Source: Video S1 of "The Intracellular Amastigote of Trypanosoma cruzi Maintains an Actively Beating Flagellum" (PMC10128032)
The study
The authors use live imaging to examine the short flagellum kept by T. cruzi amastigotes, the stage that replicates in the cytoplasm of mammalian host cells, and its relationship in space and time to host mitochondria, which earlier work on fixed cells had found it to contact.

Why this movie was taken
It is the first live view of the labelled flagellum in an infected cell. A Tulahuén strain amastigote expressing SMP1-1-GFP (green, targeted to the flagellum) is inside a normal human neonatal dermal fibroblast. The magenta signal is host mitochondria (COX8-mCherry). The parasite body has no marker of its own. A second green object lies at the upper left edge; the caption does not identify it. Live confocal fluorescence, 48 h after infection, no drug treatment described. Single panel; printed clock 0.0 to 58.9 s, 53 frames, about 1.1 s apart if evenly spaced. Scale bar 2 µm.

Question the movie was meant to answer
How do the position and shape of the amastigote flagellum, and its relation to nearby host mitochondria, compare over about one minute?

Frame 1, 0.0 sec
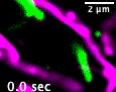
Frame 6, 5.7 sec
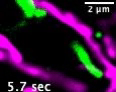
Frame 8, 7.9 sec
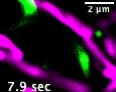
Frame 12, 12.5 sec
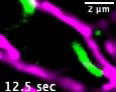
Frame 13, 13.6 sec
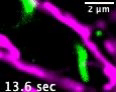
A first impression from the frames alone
The short amastigote flagellum bends actively and reversibly about a nearly fixed base. Frames: the base stays within a few tenths of a micrometre while the tip often moves about 1 µm or more between samples (about 1.5 µm from frame 44 to 45). Curvature changes locally and reverses (sharp basal bend at frame 40; opposite bends at frames 43 and 44). Neighbouring mitochondria move much less. Established: this flagellum was long regarded as an immotile remnant. Inference: bends to both sides fit axonemal bending better than Brownian pivoting or host transport. The parasite shows no net swimming, so the movement may serve probing, local stirring or signalling.

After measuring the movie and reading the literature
Chagas parasite's short inner-cell flagellum really beats
The stubby flagellum of one intracellular Chagas parasite bends back and forth about a nearly fixed base, exactly as the paper that published this movie reports in its title.

The decisive control, a movie of paralysed or drug-treated parasites, is not among the supplied files; for active force I rely on the paper's plotted inhibitor data.

An amastigote of Trypanosoma cruzi sits in the host cytoplasm with a flagellum about 2.7 µm long, for decades treated as a leftover. The first reader saw it bend about a fixed base, and the pixels of this one flagellum agree. In the 34 of 53 frames where most of the shaft is in focus, the base wanders by an SD of about 0.1 µm. The tip steps a median 0.72 µm per frame over the movie, and 1.38 µm from frame 44 to 45, both full-length shapes; 4 of 20 full-length pairs exceed 1 µm. The shaft is not a rigid rod on a hinge: the tangent angle between base and tip ranges from -27 to +38 degrees over 40 frames and changes sign between frames 43 and 44, whereas near-identical postures differ by 1.5-4 degrees. Strong bends lean to one side (8 frames against 3). Mitochondria move a median 0.010-0.016 µm and at most 0.13 µm per frame, so neither drift nor host transport explains it.

In 19 of 53 frames the flagellum is foreshortened, so the movement is three-dimensional and some tip steps are loss of focus. At 1.1 s per frame a ~0.7 Hz beat is aliased: the movie shows that it bends, not how it beats.

The behaviour is clear in 4 of 5 other movies, covering three more strains and a mouse cell; bright-field S2 is only weakly consistent. Timing in the faster movies is irregular.

It is the paper's title claim. Figure 1D appears to be frames 44-49 with the clock reset. The authors show dynein arms, quantify about 0.7 Hz quasiperiodic beating, find it in parasites freed from host cells, and impair it reversibly with a parasite respiration inhibitor. Dynein as motor is inferred. Functions are discussed there and in a commentary and remain untested.

One side observation may be unpublished: the far side of the body changes in step with flagellar posture in 2 of 3 movies tested (R2 0.41 and 0.63, null maxima 0.13 and 0.15), shifting 0.12-0.16 µm; the CL Brener movie speaks against it. Cause is untested and focus shifts are not excluded. An apparent fast-stroke beat proved a segmentation artefact.

Verdict: real, correctly read as active beating, and already the source paper's central result.

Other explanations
1. Brownian or cytoplasmic agitation (about 1%): predicts organelle-like movement and no drug dependence. Mitochondrial median step is 0.010-0.016 µm against 0.72 µm for the tip, and a respiration inhibitor reversibly impairs the movement. For it: irregular timing.
2. Host transport or mitochondrial pulling (about 1%): tip contact at frames 44 and 49 makes it plausible, but the mitochondrion does not follow the tip, and isolated amastigotes beat slightly faster.
3. Rigid pivoting or whole-body rocking with no bend (under 1% as the whole account): a straight rod cannot project as a curve, and curvature changes sign. For it: small far-body movement linked to flagellar posture in 2 of 3 movies tested.
4. Imaging artefact (drift, defocus, splicing; under 1% as the whole account): defocus explains short frames, not the full-length bent ones; no repeated frames (frame differences 5.9-13.4).

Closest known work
PMC10128032 (opened): the nearest; the same movie and the same claim, with quantification and inhibitor tests. Nothing in the reader's claim is left as new. PMC10470501 (opened): commentary on beating, rotational movement and possible functions; says flagellum-powered cell movement 'has not been reported yet'. PMC10286712 (passages opened): restates low-frequency aperiodic beating and intermittent mitochondrial contact. Not opened, abstracts only: PMC4682162 and PMC12233823 (Leishmania amastigote: 9+0, non-motile); PMC7595685 (Leishmania asymmetric beat rotates the cell).

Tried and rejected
Beat frequency from Video S1: rejected, sampling too slow. Fast-stroke/slow-return beat in S5 (velocity skew 4.48; S3 0.06 and S4 -0.03 show no such asymmetry): rejected, since in frames 191-198 and 264-268 the mid-shaft dims out of focus and the thresholded blob jumps to the base. First body-coupling estimate (R2 0.76 in S3): rejected as flagellum or drift entering the mask; R2 falls to 0.10, below its null, in a far box and stays unconvincing in a tighter one. S3 also drifts more than it rocks (0.47 x 0.29 µm). Body-centroid step of a check: poor proxy, not used. S2 activity map: weak, text-contaminated, not quantified.

